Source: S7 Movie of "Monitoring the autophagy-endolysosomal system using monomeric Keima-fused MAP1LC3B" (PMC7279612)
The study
The authors made transgenic mice expressing the autophagy protein LC3B fused to mKeima, a fluorescent protein whose excitation depends on pH and which withstands acid. They test it as a reporter of the autophagy-endolysosomal system in the mice and in cultured embryonic fibroblasts (MEFs).

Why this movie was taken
It combines mKeima-LC3B with an acidic-vesicle dye during medium changes. Live MEFs from mKeima-LC3B mice (line BDKLC3_17-1) are filmed by confocal microscopy at 37°C. Single merged view: green is mKeima excited at 458 nm (neutral pH), red is mKeima excited at 561 nm (acidic pH), so yellow is both; blue is LysoTracker blue, marking acidic vesicles. Cells spend 1 min in nutrient-rich DMEM, then medium is switched to starvation medium (EBSS) and back, repeatedly, every 80 s. The switches are not labelled in the two frames seen. One optical plane every 2.5 s; printed clock 0 to 3 min 49 s. Scale bar 10 µm.

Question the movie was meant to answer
Does the mKeima-LC3B signal, including in LysoTracker-positive vesicles, change when the medium is switched, and if so how, when and where?

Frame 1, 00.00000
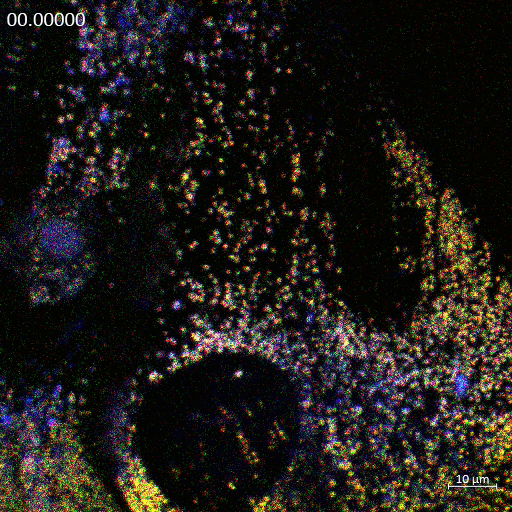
These are mouse embryonic fibroblasts whose autophagy-endolysosomal system is marked by mKeima-LC3B. LC3B is normally partly cytosolic and partly attached to lipid on autophagosomes, and in other work also on some endolysosomal membranes. Autophagosomes fuse with lysosomes, where V-ATPase pumps in protons and hydrolases digest the cargo. mKeima survives this, so its excitation shifts from 458 toward 561 nm as its surroundings acidify. Amino acids keep mTORC1 active and restrain autophagy; starvation lifts that restraint. Building a new autophagosome typically takes several minutes, so any response within an 80 s switch would more likely reflect changes in pH or in existing vesicles.

At clock zero, in nutrient-rich medium, the cells already hold a large vesicular LC3B pool. Hundreds of puncta crowd around a large, mostly signal-free oval, probably a nucleus, and spread more sparsely into the cell's outer regions. Most respond to both excitations, which suggests intermediate pH or neutral and acidic pools too close to resolve; the merge alone cannot give a pH. LysoTracker overlaps many puncta beside the oval but is weaker in those along the cell's outer edge, so acidic vesicles appear concentrated near the nucleus. A few LysoTracker-rich bodies carry little mKeima, probably lysosomes with little LC3B.

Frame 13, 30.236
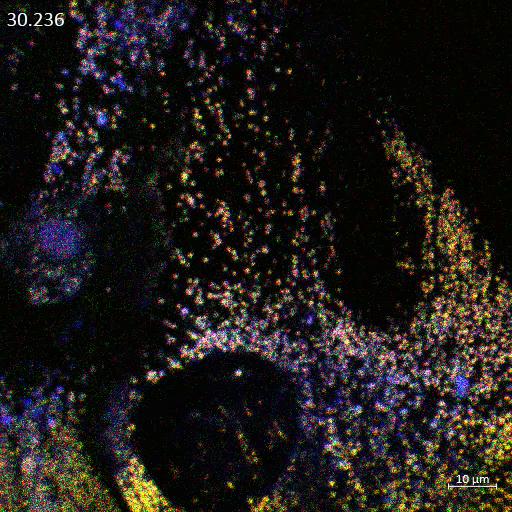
The fibroblasts hold their vesicle population close to a steady state, as expected if they are still in the opening minute of nutrient-rich medium. No wave of new LC3B puncta forms, and the LysoTracker-rich bodies stay bright and nearly in place, so acidic vesicles are evidently keeping their proton gradient. Individual puncta jostle over about a micrometre or less, while loose rows and clusters persist. This fits vesicles that are tethered or confined in crowded cytoplasm, perhaps along microtubules, with few long-range runs.

mKeima's balance between 458- and 561-nm excitation stays flat, along the outer edge as well as near the nucleus, so pH around the LC3B pool is steady. LysoTracker alone creeps up, by about 5%. The dye is probably still loading into acidic vesicles, because a fall in luminal pH should also have moved mKeima. This half-minute is the baseline against which any starvation response must be judged.

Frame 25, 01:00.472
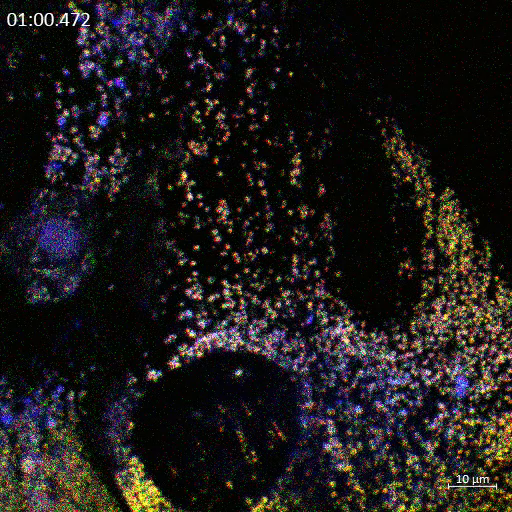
The fibroblasts reach the end of their scheduled minute in nutrient-rich medium with the autophagy-endolysosomal system still near steady state. LC3B puncta reshuffle slightly within the same rows and clusters. No shift between mKeima's two excitations exceeds the frame-to-frame flicker, in the outer-edge puncta or elsewhere, so the LC3B pool is neither acidifying nor neutralizing.

Acidic vesicles keep their LysoTracker, so V-ATPase pumping presumably still balances proton leak; the dye rises only another 3% or so, continuing its slow loading. Most vesicles stay put, but one LysoTracker-rich body in the neighbouring cell travels about 3 µm in the first 15 s or so, then nearly stalls. At roughly 0.2 µm/s, this resembles a short motor-driven run followed by tethering, though a single optical plane cannot exclude a different vesicle coming into focus.

The switch to EBSS is due at about this moment, so this interval serves as baseline and says nothing yet about starvation.

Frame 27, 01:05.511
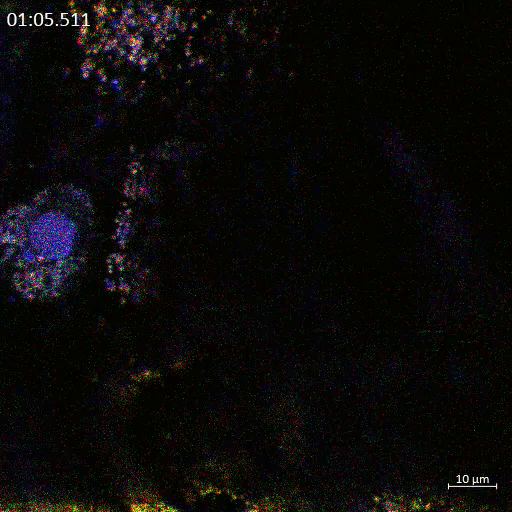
The fibroblasts have most likely been mechanically displaced relative to the optical plane by the medium switch, rather than having lost their autophagic and acidic vesicles. Within about 5 s the large cell's puncta disappear at both mKeima excitations and in LysoTracker together. A band across the cell drops out first while puncta beyond it remain visible, as a jolt during scanning would produce. Faint haze along the former outer edge suggests the cell is still there, out of focus.

Starvation cannot plausibly clear hundreds of LC3B vesicles this fast. Collapse of the proton gradient would release LysoTracker but should favour mKeima's 458-nm excitation, not extinguish both. Meanwhile, the rounded neighbour's puncta sharpen around its LysoTracker-positive centre, and a new column of vesicles appears beside it, probably because the plane now cuts taller cells or higher regions. A true cell contraction or partial detachment remains possible. No pH or autophagy response can be read from this interval.

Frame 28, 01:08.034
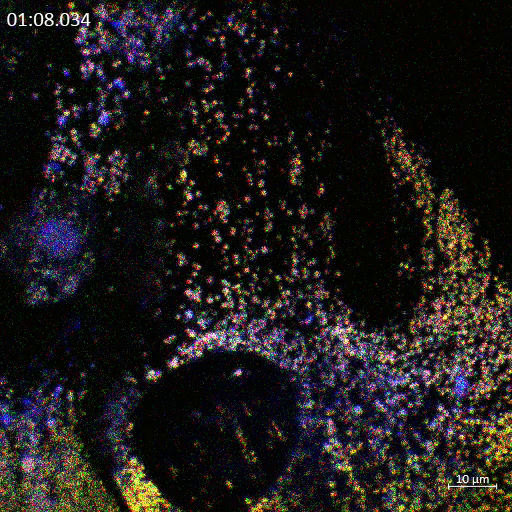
The fibroblasts' autophagy-endolysosomal system was intact all along. Within one 2.5 s interval, the large cell's full vesicle population reappears around its nucleus and out to its edge, in both mKeima excitations and LysoTracker. Neither autophagosome formation nor re-acidification could rebuild hundreds of LC3B puncta this fast. The rounded neighbour does the reverse: its puncta blur and the column of vesicles beside it disappears. Such reciprocal changes fit the optical plane returning to the flat cells, so the contraction or detachment left open earlier is now much less likely.

The pH-related layout has also come back: LysoTracker is strongest in the crowded perinuclear vesicles, while outer-edge puncta carry mKeima at both excitations with little LysoTracker. Proton gradients therefore persist, and no broad collapse or acidification is evident. If EBSS arrived with the jolt, only seconds have passed, and small ratio differences could still reflect a slightly different plane. This frame is best used as the starting point for judging a starvation response.

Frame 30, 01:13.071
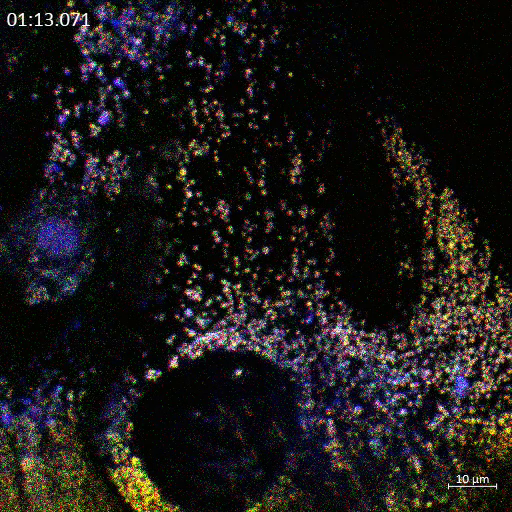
The fibroblasts show no resolved autophagic or pH response in this interval, which, if EBSS arrived with the jolt, lies within its first seconds. Above the nucleus and along the outer edge, LC3B puncta keep their arrangement and their mix of 458- and 561-nm excitation, with only small jostling. LysoTracker-rich bodies stay bright and in place, so acidic vesicles are still holding their proton gradients.

The local exception comes in the last 2.5 s. Puncta thin out and blur in the cytoplasm beside the nucleus farthest from the outer edge, and the mKeima streaks across the nucleus fade. Those streaks are probably vesicles lying in grooves of, or just above or below, the nucleus. Meanwhile more puncta appear along the nucleus's opposite flank. Loss and gain together in neighbouring regions, in LysoTracker as well as mKeima, suggest the cell has settled or tilted slightly through the optical plane, rather than degraded LC3B. The previous frame is therefore a sound reference only for the steadier regions.

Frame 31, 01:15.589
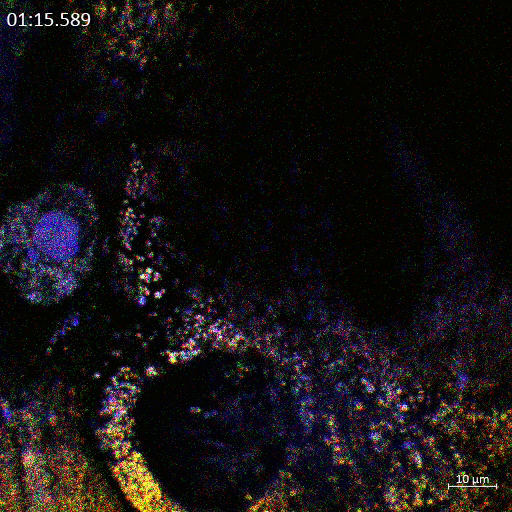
The fibroblasts have again shifted relative to the optical plane, with no sign that their LC3B vesicles were destroyed. Within 2.5 s the flat outer region loses nearly all its sharp puncta at both mKeima excitations, leaving a haze in the shape of the former edge. The rounded neighbour and the vesicle column beside it sharpen again, as at 01:05. Vesicles flanking the nucleus stay resolved, consistent with the plane now cutting higher, where only the thicker perinuclear cytoplasm and taller cells reach.

Among the vesicles still in view beside and below the nucleus, mKeima already leans about 20% further toward 561 nm. The 561-nm signal gains much more than the 458-nm signal. The similar plane at 01:03 gave only about 5%, so this is probably the first trace of acidification. The upper cells, probably scanned slightly earlier, show none. LysoTracker-dominated haze at the edge is too defocused to read.

Two disturbances about 10 s apart could mark removal and then addition of medium. The new lean starting with the second suggests EBSS is arriving about now rather than at 01:05.

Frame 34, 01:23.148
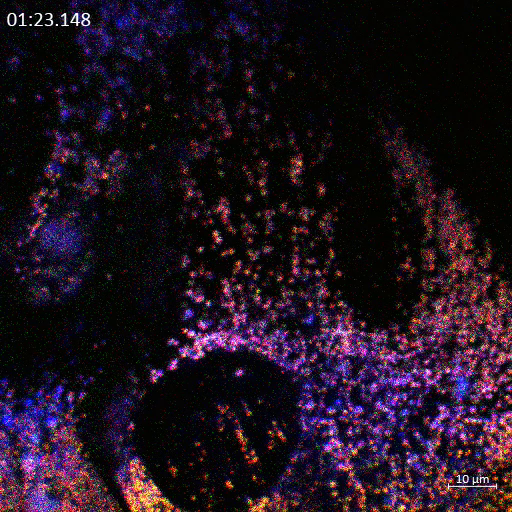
The fibroblasts' LC3B vesicles come back into the optical plane with mKeima shifted strongly toward 561-nm excitation: existing vesicles have probably become more acidic within about 8 s. A new jolt blurs nearly all the cells by 01:18. Vesicles lying over or under the nucleus then sharpen first, and the rest of the large cell follows by 01:23, so its hundreds of puncta were refocused rather than newly made.

Compared with the frames before the jolt, 458-nm signal is roughly 25-40% lower, whereas 561-nm signal is unchanged or higher. Defocus should dim both together, so such opposite changes are better explained by pH. The shift spans the outer edge, the perinuclear vesicles, the mKeima-rich band and the hazy cell beside it. LysoTracker also rises by about half in the perinuclear cytoplasm, as expected if acidic lumens trap more dye, although part of that may be depth or fresh dye.

Clusters above the rounded neighbour have shifted less so far. New autophagosomes could not form this fast, so EBSS is acting on compartments already present, and perhaps on the cytosol around them.

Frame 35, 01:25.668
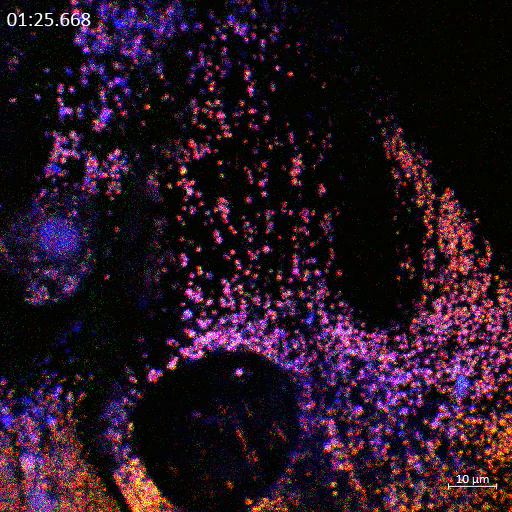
The fibroblasts' mKeima leans still further toward 561-nm excitation as more of the cell comes into focus, so the acidification outlasts the disturbance. Along the tapering outer edge, puncta sharpen and brighten mainly at 561 nm, and their 561/458 ratio is now nearly twice its nutrient-rich value. Puncta between the nuclear areas, perinuclear vesicles and the mKeima-rich band have moved about as far. The response is therefore not confined to vesicles with abundant LysoTracker, which suggests either that LC3B compartments of many kinds acidify together or that cytosolic pH falls around them.

Clusters above the rounded neighbour snap into focus and begin to catch up, gaining LysoTracker as well as 561-nm lean; they were already faintly present, so they are not new autophagosomes. Their lag of a few seconds could reflect slower medium exchange around that cell.

Depth is still changing, as the fading streaks across the nucleus show, but those streaks carry the same 561-nm lean as the rest. Acidic vesicles keep their dye, so proton gradients survive.

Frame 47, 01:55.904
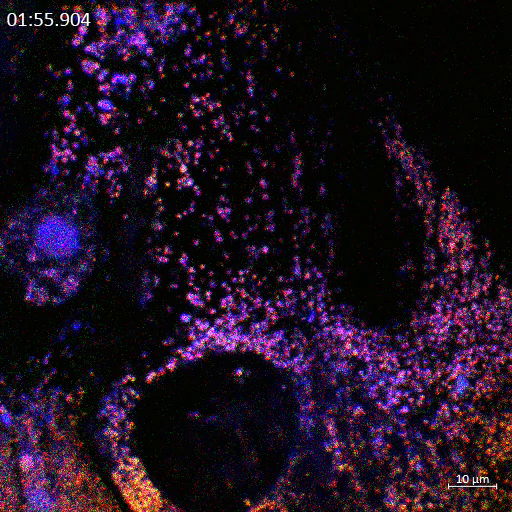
The fibroblasts complete the shift within about the first 5-10 s and then hold it: mKeima's 561/458 ratio settles near twice its nutrient-rich value and stays there through 01:55. The rounded neighbour's clusters catch up, and outer-edge puncta, perinuclear vesicles and the mKeima-rich band all share the plateau. Because the rows and clusters keep their layout, existing compartments are changing pH, not being replaced.

LysoTracker gives independent support. In the flat cytoplasm and in the clusters above the neighbour it peaks roughly 50% above its earlier level, then declines slowly, as dye trapped by more acidic lumens would do, though fresh dye in the medium could contribute. A fast rise followed by a plateau suggests an ion or weak-base shift. In other work on mouse embryonic fibroblasts, amino-acid and mTORC1 control of V-ATPase lowers lysosomal pH over tens of minutes (PMC9385660), which is too slow.

Both mKeima signals fade in parallel along the edge while the ratio holds, so slow focus drift or bleaching explains that fading.

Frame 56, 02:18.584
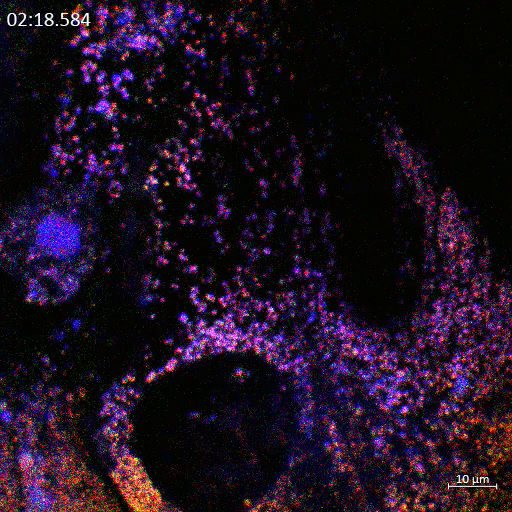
The fibroblasts hold their acidified state to the end of the scheduled starvation period. The 561/458 balance of existing LC3B puncta stays near twice its nutrient-rich level, with only flicker, so the response was fast and sustained rather than progressive. The outer-edge puncta dim at both excitations together, which fits slow focus drift or bleaching, not a return toward neutral pH.

LysoTracker-rich bodies keep their dye, so proton pumping probably still matches leak; overall dye signal slips a little, as continued imaging alone could cause. LC3B puncta hold their rows and clusters and shift mostly by about a micrometre or less, with no visible wave of new autophagosomes, as expected so early. Above the rounded neighbour, one cluster gradually resolves into a ring about 3 µm wide. It could be LC3B on an enlarged endolysosome's membrane, or just puncta around a gap; it was faintly present earlier, so it is not evidence of new formation.

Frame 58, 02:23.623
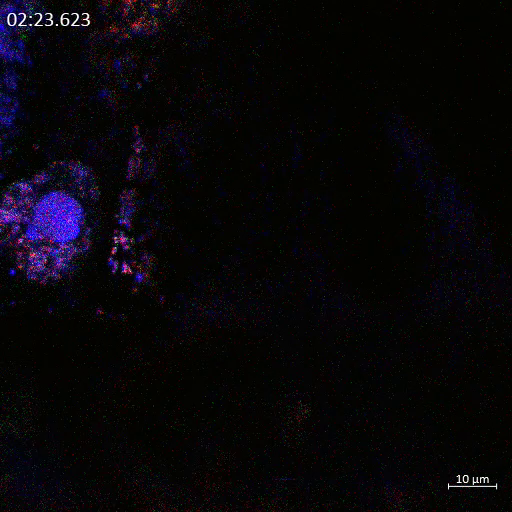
The fibroblasts have been displaced from the optical plane again, most likely by the switch back to nutrient-rich medium, and have not lost their LC3B vesicles. By 02:21 LC3B puncta near and below the large nucleus blur and streaks appear across it, while those farther up keep their arrangement and mKeima balance. That fits a jolt arriving partway through a scan. By 02:23 the flat cells lose both mKeima signals and nearly all LysoTracker, while the rounded neighbour and the vesicle column beside it sharpen.

This repeats the 01:05 disturbance about 78 s later, close to the 80 s schedule. At the earlier exchange mKeima did not shift until a second jolt 10 s later, so this one may likewise mark removal of EBSS rather than arrival of DMEM.

No response to refeeding can be read: what remains in focus still leans toward 561 nm. The neighbour's LysoTracker-positive centre is about 10 µm wide, too large for an ordinary lysosome. It could be a giant vacuole or a dye-binding nucleus, so its brightness is weak evidence for lysosomal acidity.

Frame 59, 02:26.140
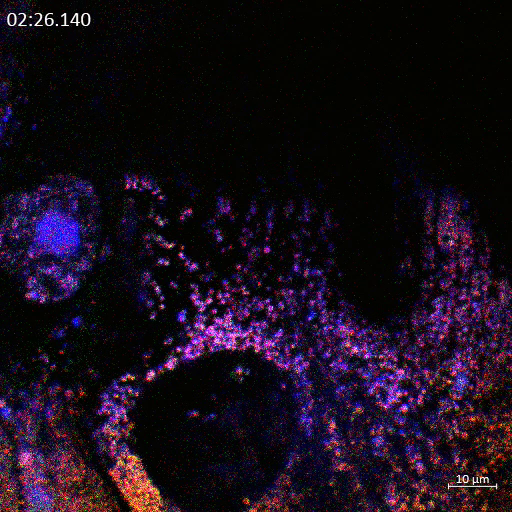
The fibroblasts kept their LC3B vesicles through this disturbance: within 2.5 s, hundreds of puncta return around the nucleus and along the outer edge, far too fast for new autophagosomes. The upper cytoplasm is still missing and puncta at its border are drawn out, so the flat cell probably moved back into the plane partway through the scan. The rounded neighbour fits this, as its LysoTracker-positive centre shrinks and shifts by about 2 µm.

The returning vesicles carry the same strong 561-nm lean as before the jolt. It is about equal above the nucleus, in the vesicles farther down and in the mKeima-rich band, so the band, brighter at both excitations, simply holds more mKeima. Leaving and re-entering the plane has not reset the ratio, which makes depth a poor explanation for the acidification seen since 01:23. LysoTracker retention argues against broad collapse of proton gradients. Refeeding has not visibly begun to act.

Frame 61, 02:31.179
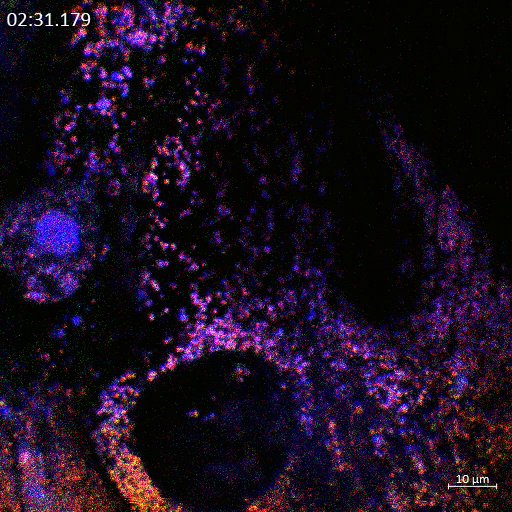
The fibroblasts have recovered their LC3B vesicles almost completely, still in the acidified state, so fresh nutrient-rich medium has probably not yet reached them. By 02:28 the missing upper cytoplasm is back with its clusters, confirming that the previous scan caught the cell mid-return. Over the next 2.5 s those puncta keep their places and their 561-nm lean, with LysoTracker overlap, so proton gradients persist there.

The mKeima-rich band beside the nucleus is bright at both excitations, but its 561/458 balance matches that of the other vesicles, so it shows more reporter rather than a different pH. Toward the outer edge puncta soften and dim without 458-nm gain, which is defocus and not neutralization.

Several mKeima rings about 3–4 µm wide resolve above the rounded neighbour and hold their shape. They may be LC3B-decorated enlarged endolysosomes, but puncta clustered around unlabelled vacuoles would look similar.

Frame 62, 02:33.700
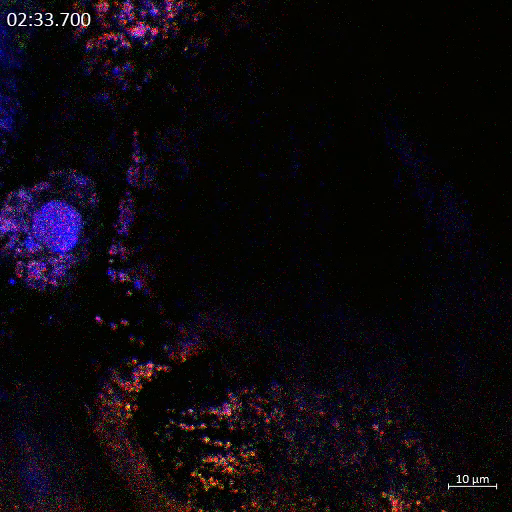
The fibroblasts have been displaced from the optical plane again, with no sign that refeeding cleared their LC3B vesicles. Within 2.5 s the flat cytoplasm and outer edge lose both mKeima signals and most LysoTracker, while the rounded neighbour and the vesicle column beside it sharpen in their familiar places.

Rows of puncta now resolve across the nuclear area, as they did in earlier jolts, so they are probably existing vesicles lying over the nucleus or in its folds, exposed by a higher plane. They hold relatively little LysoTracker, yet lean toward 561 nm about as strongly as vesicles elsewhere. The mKeima shift therefore does not depend on a vesicle being rich in dye.

This jolt follows the 02:23 one by about 10 s, as 01:15 followed 01:05, strengthening the idea that each switch removes medium and then adds the new one. On that reading EBSS arrived near 01:15 and DMEM is arriving about now. The vesicles still in view remain acidified, so refeeding has not yet taken effect.

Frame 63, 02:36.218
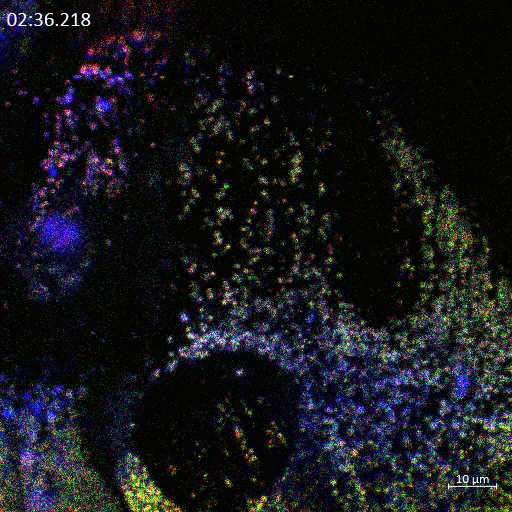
The fibroblasts' LC3B vesicles return to the optical plane with the acidification reversed: within one 2.5 s interval mKeima's 561/458 ratio in most of the large cell falls by more than half, to somewhat below its starting value. Hundreds of puncta reappear while the rounded neighbour blurs, so these are refocused, not new, vesicles. The outer edge, perinuclear vesicles, mKeima-rich band and hazy neighbouring cell all turn neutral-leaning together. LysoTracker in the flat outer cytoplasm is near its pre-starvation level but stays strong around the nucleus, so proton gradients have not broadly collapsed.

DMEM has probably just arrived. Existing LC3B compartments are becoming less acidic, or cytosolic pH is rising around LC3B on their outer faces; either would be faster than any remodelling of autophagosomes. Glutamine-derived ammonium is one candidate, because in other work adding glutamine raises lysosomal pH without apparent delay, peaking within 90 s (PMC9819001).

Puncta above the rounded neighbour still favour 561 nm, as they lagged during acidification too. Parts of the large cell at the same height have already switched, so scan order alone does not explain the delay; slower local medium exchange might.

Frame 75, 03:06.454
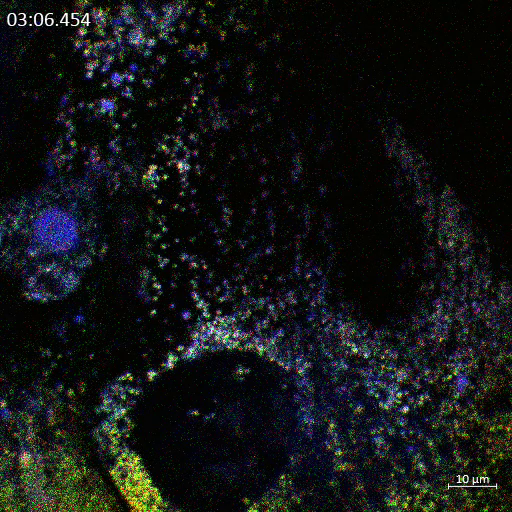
The fibroblasts keep the neutral-leaning state that refeeding brought, throughout the cell. Perinuclear vesicles, the mKeima-rich band and the hazy neighbouring cell hold a steady 561/458 balance from 02:38 to 03:06. Along the outer edge the ratio drifts up slightly by 02:51 as puncta fade at both excitations, but it remains less than half its starvation value. This is settling through the optical plane, not renewed acidification.

Above the rounded neighbour, vesicles complete the switch by 02:38: their 561-nm lean gives way to the same neutral-leaning mix, one scan after the large cell, and persists to 03:06. Their clusters also refocus, but the change matches the rest of the field, so pH is the better explanation.

Vesicles along the nucleus's flank and in the rounded neighbour gradually sharpen around unlabelled gaps while the edge dims, as a slowly tilting cell would produce. LysoTracker falls back toward or below its pre-starvation level, partly with that drift, but acidic bodies keep their dye. Proton gradients survive, and no wave of new autophagosomes is evident.

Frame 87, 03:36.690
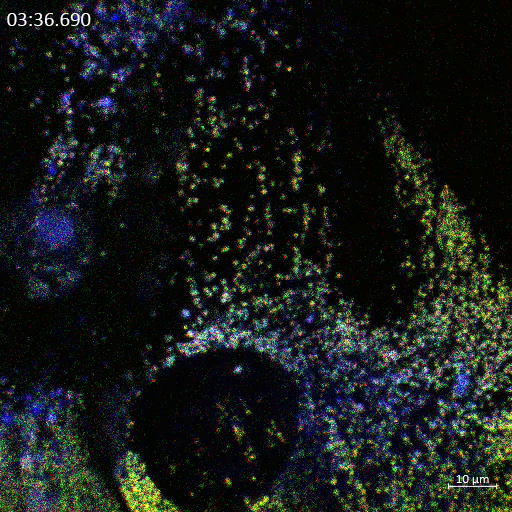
The fibroblasts bring their flat LC3B vesicle pool back into sharp view late in the nutrient-rich period, with mKeima still neutral-leaning everywhere. Between 03:06 and 03:16, edge puncta regain both excitations while the rounded neighbour and the nucleus's flank blur, so the plane has probably returned to the flat cytoplasm. The recovery shows that the preceding fading there was mostly defocus, not LC3B loss, and that the slight edge drift away from 458 nm was also focal.

From 03:16 to 03:36, with the layout steady, the reversal is stable. The 561/458 ratio slips only a few percent further in all regions alike, which selective bleaching of the 561-nm-excited form could produce, so it need not mean further neutralization. LysoTracker has returned to about its pre-starvation level in the flat and perinuclear cytoplasm, in step with mKeima, while acidic lumens still hold dye.

Puncta reappear across the nucleus as the flat cell sharpens, so at least some probably lie beneath it, contrary to the higher plane I proposed at 02:33.

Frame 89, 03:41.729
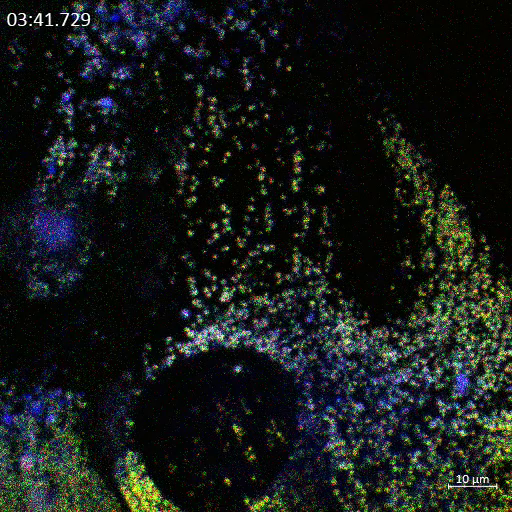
The fibroblasts hold their LC3B vesicles almost unchanged as the second nutrient-rich period nears its scheduled end. Puncta in the upper cytoplasm keep the same rows and clusters with only submicrometre jostling, and LysoTracker-rich bodies stay put and keep their dye, so acidic vesicles are presumably still balancing proton pumping against leak. The widespread blur that accompanied earlier switches is absent, so if the next EBSS exchange is due about now, it has not visibly disturbed the cells.

The outer-edge puncta still carry strong 458-nm mKeima signal, as do the perinuclear vesicles and the mKeima-rich band, so the neutral-leaning state has now lasted more than a minute after refeeding. Differences between these frames do not exceed flicker. The LC3B pool is at a new steady state and gives a clean baseline for another switch.

